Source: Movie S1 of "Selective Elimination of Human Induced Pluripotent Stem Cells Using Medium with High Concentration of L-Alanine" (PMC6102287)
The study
The authors expose undifferentiated hiPSCs and several differentiated human cell types to culture medium with a high concentration of the amino acid L-alanine, then return them to normal medium, and compare how the cells respond. They also vary the temperature of the treatment.

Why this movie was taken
It is one of four movies of hiPSCs (line 201B7) filmed around the medium changes, at 37 °C or 4 °C. This one covers the change from normal medium to medium with 1.2 mol/L L-alanine at 37 °C, from before to just after the change; the exact moment of addition is not marked. Single panel, apparently phase contrast, with no fluorescent marker described. The printed clock runs from 00:00 to 00:19, most likely minutes:seconds, though its unit is not labelled. Scale bar 100 µm.

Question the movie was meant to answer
Does the appearance of the hiPSCs change when the L-alanine medium is added at 37 °C, and if so, how and when?

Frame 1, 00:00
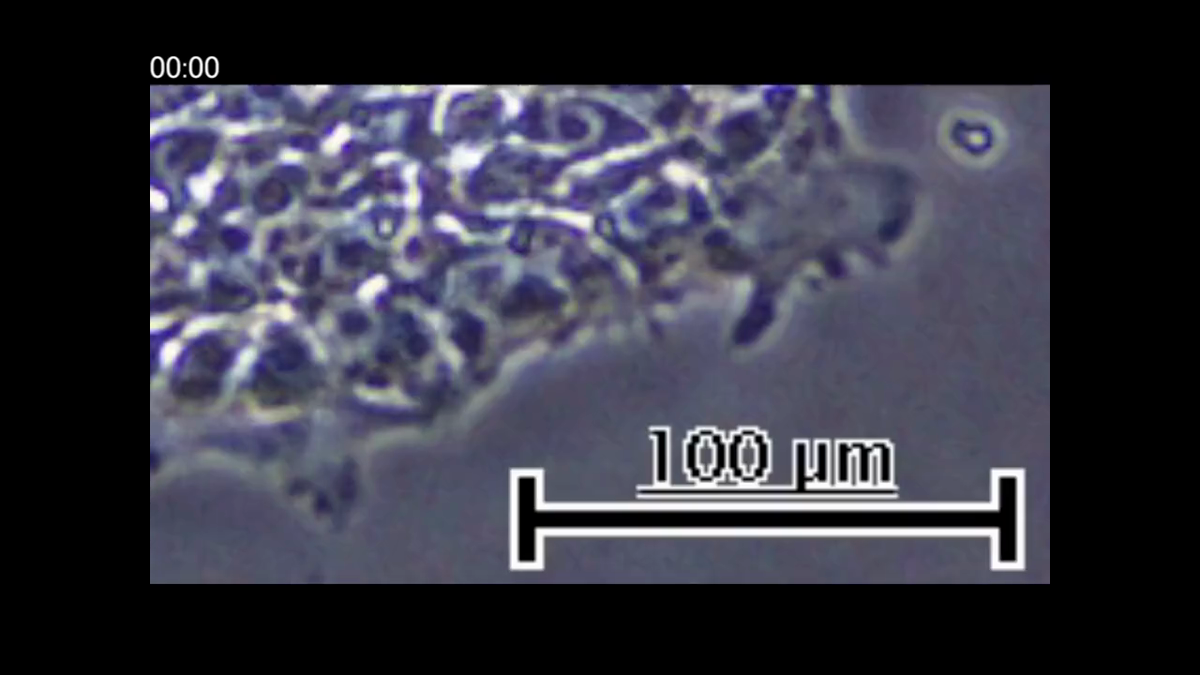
These hiPSCs live as an epithelial-like colony, and we are looking at its margin. In such colonies E-cadherin junctions hold the cells tightly together, while integrins anchor border cells to the matrix and actin pushes their free edges outward. Here the interior cells are packed closely, with bright phase halos along many boundaries and dark, rounded bodies inside that are probably nuclei or nucleoli. At the margin, cells spread broad, thin lamellae and short protrusions onto bare substrate, so they are still attached and spread.

Each cell holds its volume by balancing water and solutes across a membrane that water crosses within seconds. L-alanine enters more slowly, through amino acid transporters such as the Na⁺-coupled SNAT and ASCT families. At 1.2 mol/L it adds roughly 1,200 mOsm to a medium of about 300, so the experiment probes a severe osmotic load as well as an amino acid supply. I would expect water loss and shrinkage first, with any recovery depending on alanine uptake. The concentrated medium should also have a higher refractive index, which could weaken phase contrast without any change in the cells.

The colony now looks intact, with no obvious general shrinkage or detachment, consistent with normal medium, though one frame cannot prove that.

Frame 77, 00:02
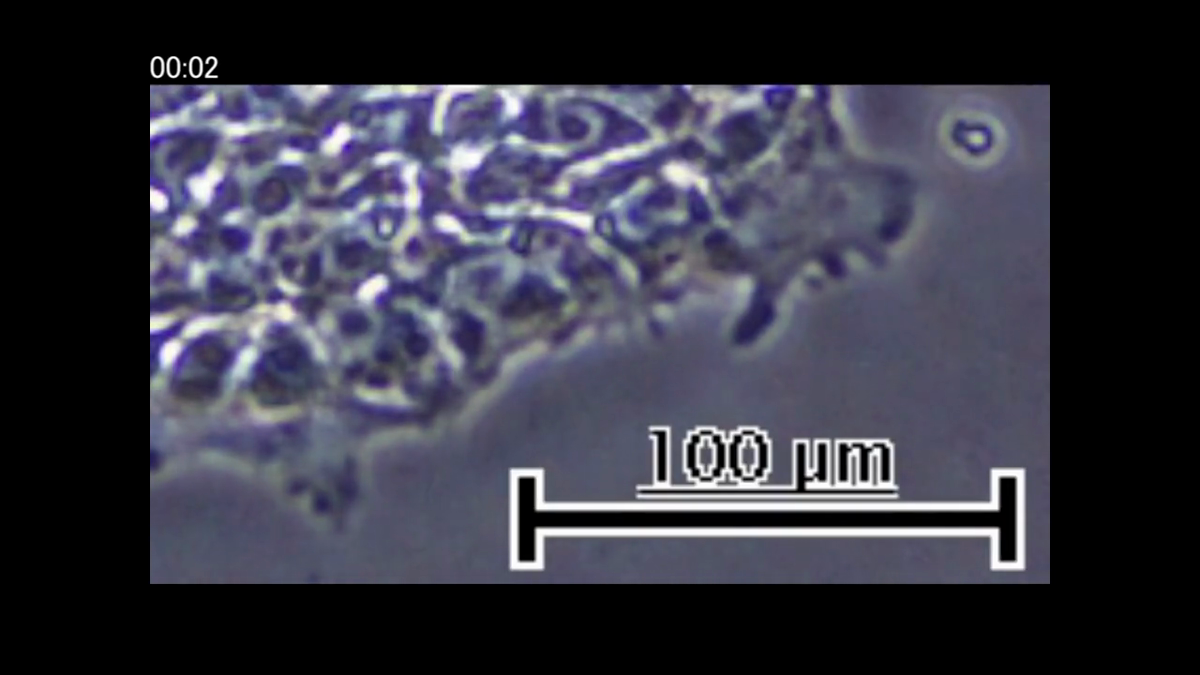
The colony is holding its volume and its grip on the substrate. Interior cells keep the same outlines and boundary halos, and the border cells keep their lamellae and short protrusions, with no retraction or widening of gaps between neighbours.

Water leaves mammalian cells within seconds of a strong hyperosmotic step, so unchanged cell size and contrast suggest that the concentrated L-alanine has probably not yet reached these cells. The halos have not weakened either, so there is no sign of a denser medium around them. The small rounded body beyond the margin stays put, which gives no hint of fluid exchange, although it may simply be stuck down.

The still margin says little about actin activity. If the clock reads minutes:seconds, only about two seconds have passed, and lamellae that typically advance micrometres per minute would barely move. This interval therefore serves as a stable baseline.

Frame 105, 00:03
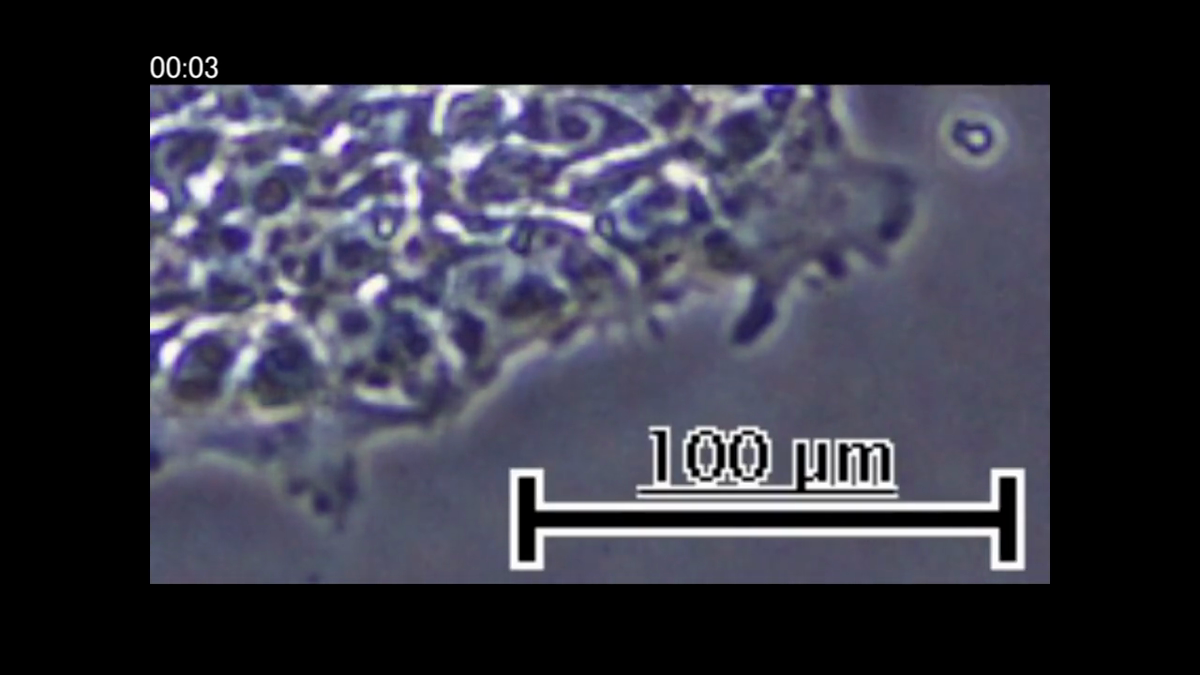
The colony remains in its resting state, with no visible change in cell size, boundary halos or the lamellae and protrusions of the border cells. Even the thin lamella beneath the two domed cells at the margin keeps its outline. It should be a sensitive place to look, because such a flat sheet holds little water for its membrane area and would probably wrinkle, thin or pull back early under osmotic water loss.

The cells therefore still give no sign that concentrated L-alanine has reached them, and the undiminished halos agree with that. A very recent arrival, with too little water lost to see at this resolution, cannot be strictly excluded. If the clock is in minutes and seconds, the interval is about one second, too short to judge lamellar advance or alanine uptake, so it simply extends the baseline.

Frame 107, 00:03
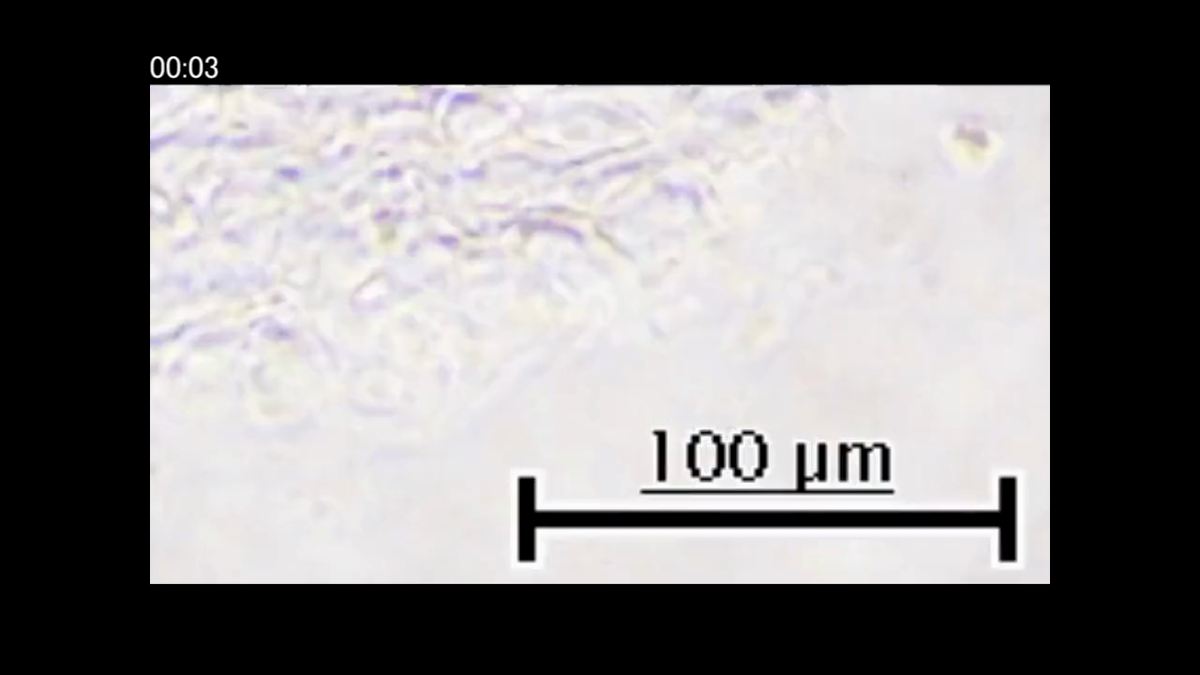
The cells' fluid surroundings are probably being disturbed at this moment, most likely by the medium change itself, while the colony stays attached. Phase contrast collapses within one clock count, and the cell-free area brightens as much as the colony. Shrinking cells or a denser medium could alter halos but would not brighten empty substrate. A tilted or lowered liquid surface, which throws the phase optics out of alignment, explains this better. Whether old medium is leaving or L-alanine medium is arriving cannot be told.

The interior cells still occupy the same region, and the small body beyond the margin has not moved, supporting the earlier guess that it is stuck down. The border lamellae have become almost invisible, but such thin sheets would fade first when contrast is lost, so this is not evidence of retraction. Osmotic water loss may be starting, but cell volume cannot be judged until contrast returns.

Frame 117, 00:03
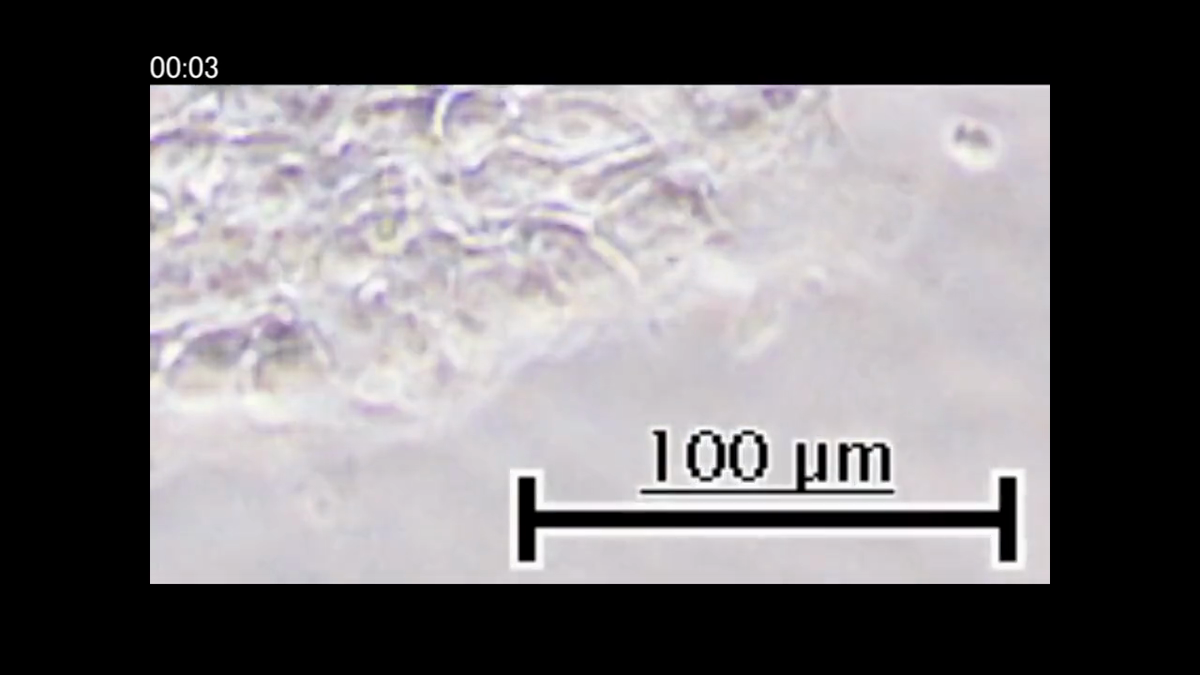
The colony is still attached and its architecture is still there, but the disturbance of the fluid above it continues, so the cells' volume cannot yet be read. A little contrast returns in one step and then largely stays at that low level, while the bare substrate remains more than twice as bright as before the fade. The curved boundaries of the interior cells and the rims of the two domed cells can be traced again in their earlier places, so the cells have not come off or collapsed.

The lower halves of the domed cells and the thin border lamellae remain nearly invisible. Such thin sheets have little optical thickness, so this is no evidence that they have retracted. A shrink-and-reswell cycle would not brighten empty substrate, and a disturbed liquid surface remains the better explanation.

Halos are weak at this stage for the same optical reason, so they say nothing about whether denser medium is present. L-alanine may be arriving under cover of the fade. Water loss would go unseen until the phase optics return.

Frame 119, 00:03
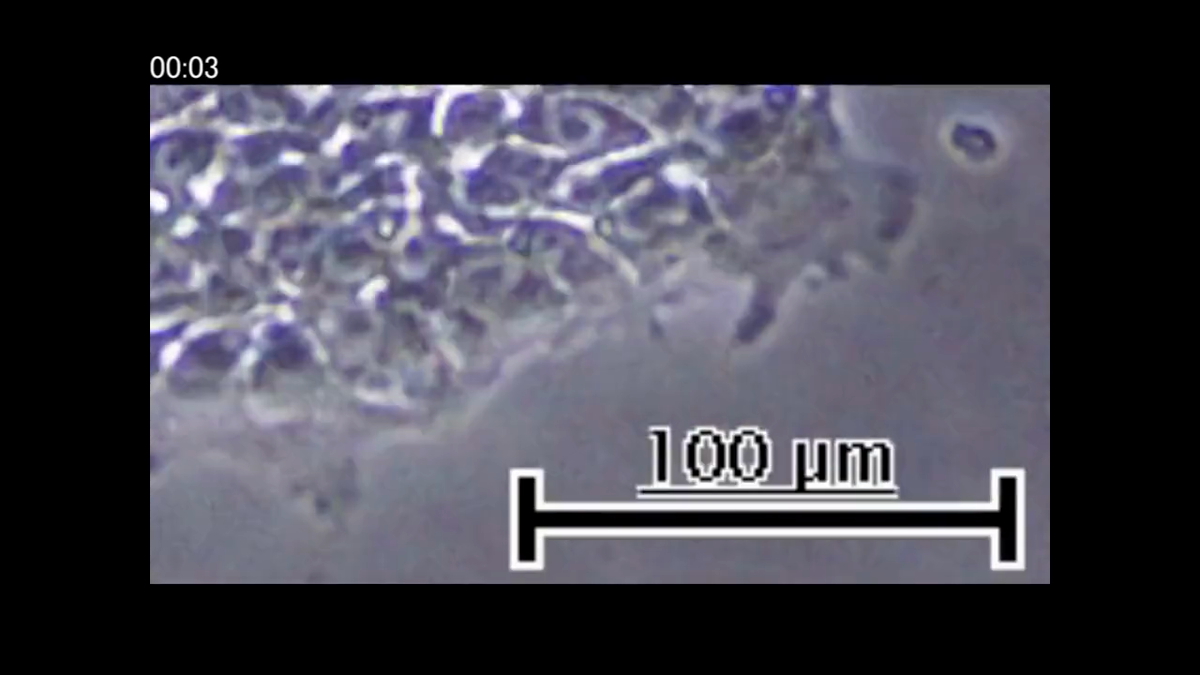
The colony's cells regain much of their phase contrast in a single step without visibly changing outline, so for them this is an optical switch rather than a volume response. Dark bodies and bright boundary halos return while the empty substrate darkens, though the substrate is still about a quarter brighter than at rest and the margin remains pale. Water crosses membranes quickly, but a whole colony changing volume within one video frame is implausible. The short protrusion at the margin turns from bright to dark in place, as expected when phase optics realign. A moving liquid surface remains likely, though a cut in the recording would look similar.

The two domed cells, the curved cell boundaries and the border lamellae are in place, so adhesion to neighbours and substrate has survived.

The small body outside the colony does look different from its resting state. Its bright, round centre is gone and its outline is longer. If it is a loose or dying cell, exposed on all sides, it may be the first to lose water to concentrated L-alanine. Rolling, defocus or the incomplete recovery of the optics could do the same.

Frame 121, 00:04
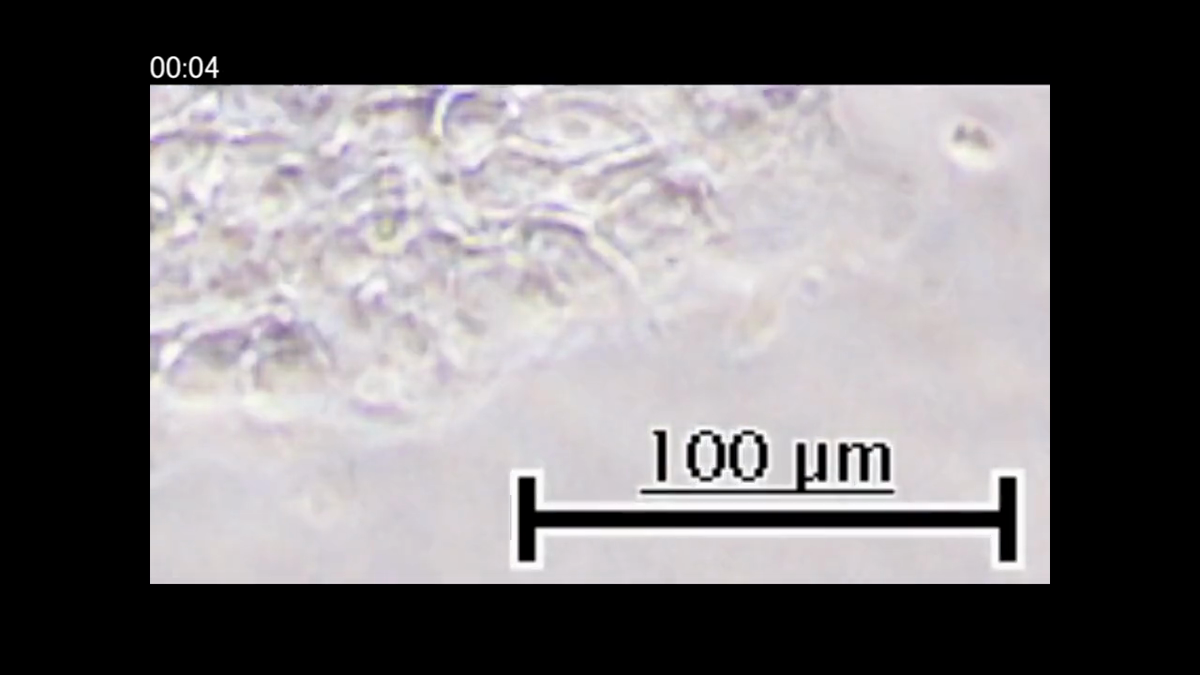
The colony is most likely still in the middle of the medium change, and its cells are holding on to each other and to the substrate while the fluid above them moves. Phase contrast is lost again and the cell-free substrate brightens strongly, which shrinking cells could not cause. The protrusion at the margin reverses from dark to bright in place, as in the earlier optical switch. This repeat points to continuing disturbance of the liquid surface.

The two domed cells, the curved junctions between interior cells and the small body outside all keep their positions, so neither junctions nor matrix adhesions have visibly given way. The thin border lamellae are barely visible, as in the earlier fade, so retraction cannot be inferred.

L-alanine may be arriving now, and water could leave the cells within seconds. Denser medium might add to the contrast loss, but it would not explain the brighter substrate. Cell volume is unreadable until the optics settle.

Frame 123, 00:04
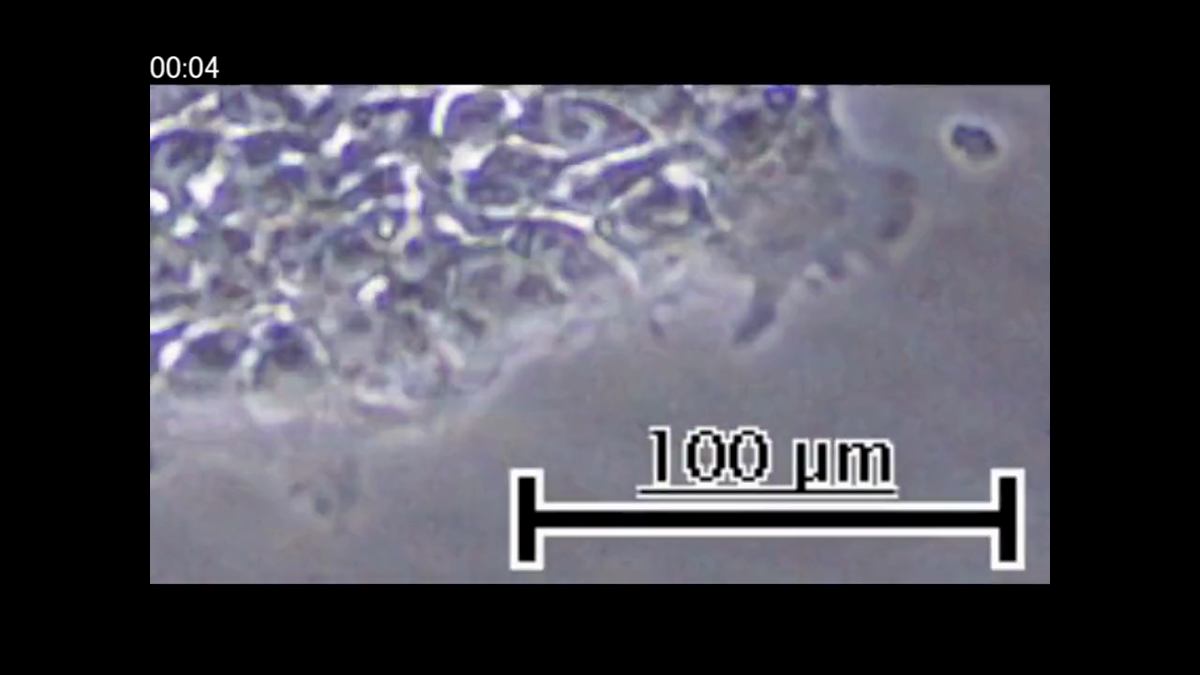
The colony comes partway out of this second fade still attached, with no visible change in the outlines of its cells. The interior cells regain dark bodies and boundary halos within one clock count, and the marginal protrusion turns dark again in place. Cells along the border are still washed out, and the bare substrate stays well above its resting brightness. Such an uneven, reversible change fits another passing disturbance of the liquid surface and weakens the idea that denser medium contributed to the fade, since dense medium would have to arrive and clear almost at once.

The border lamellae reappear faintly as broad, thin sheets, and the two domed cells and curved junctions keep their places. E-cadherin and integrin contacts are therefore probably still bearing their load, with no retraction or new gaps.

The small body outside the colony again lacks its former bright centre, now under a second set of optical conditions, so its change is harder to dismiss as part of one fade. Halos are an imperfect test for L-alanine, because water loss would concentrate the cytoplasm and could partly offset the effect of denser medium. Early exposure is therefore possible.

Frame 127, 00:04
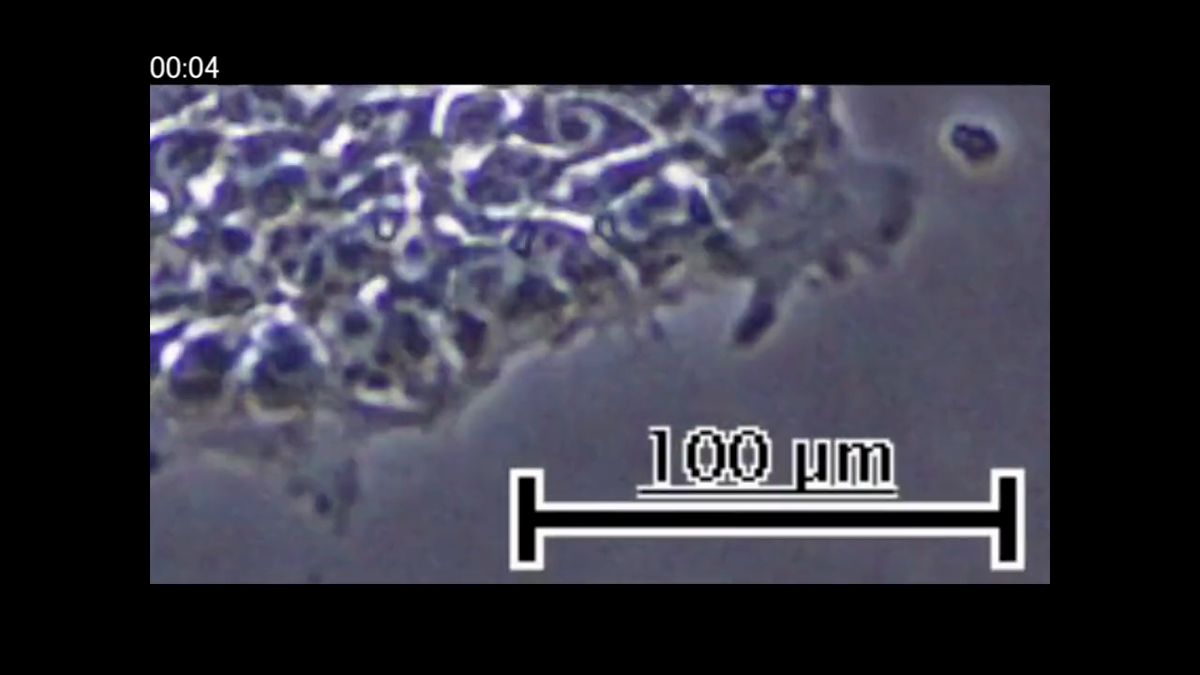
The colony's adherent cells come fully out of the fade with their outlines kept, while the small body just outside now looks collapsed. Bare substrate is back at its resting brightness, so cells can be compared fairly with their earlier state. The border cells' rounded bodies, probably nuclei or nucleoli, darken at sites where faint outlines already lay. The two domed cells keep their width and halos. The pale fringe along the margin gives way to a crisper edge in the same place, so it was mostly optical and the lamellae have not retracted. Later clearing at the margin than in the interior fits a liquid surface settling unevenly across the field.

The outside body has turned from a ring with a bright, round centre into a dark, irregular mass, displaced by about 1 µm, several times more than the nearby margin. With normal substrate brightness this is no longer explained by the fade. Osmotic water loss from a loose, possibly damaged cell is a good explanation, although rolling out of its former orientation is not excluded.

Junctions and matrix contacts look intact. L-alanine may thus already be present, with adherent cells having lost too little water to resolve.

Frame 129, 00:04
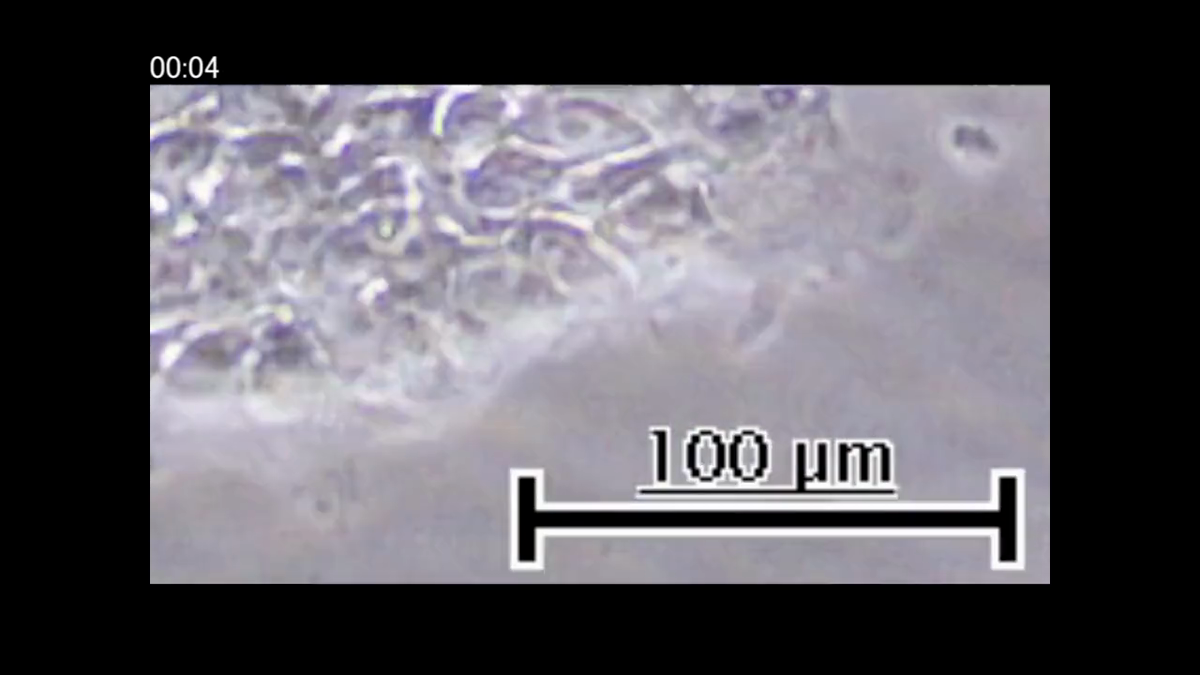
The colony is still riding out the medium change, keeping its cells in place while a third fade hides their volume. The bare substrate brightens along with the cells, and the pale fringe returns at the margin, which again fits a disturbed liquid surface.

The two domed cells now show smaller dark areas, which could be mistaken for osmotic shrinkage. Their bright upper rims stay in place and equally far apart, however, so the lower halves are probably washed out rather than drawn in. The curved junctions between interior cells also keep their positions, suggesting that cell-cell adhesion is holding. The border lamellae are nearly invisible, so their attachment cannot be judged.

Repeated fades suggest that liquid is still being removed or added, so L-alanine may be reaching the cells now. Early water loss is possible, but only outlines that stay smaller once contrast returns would show it.

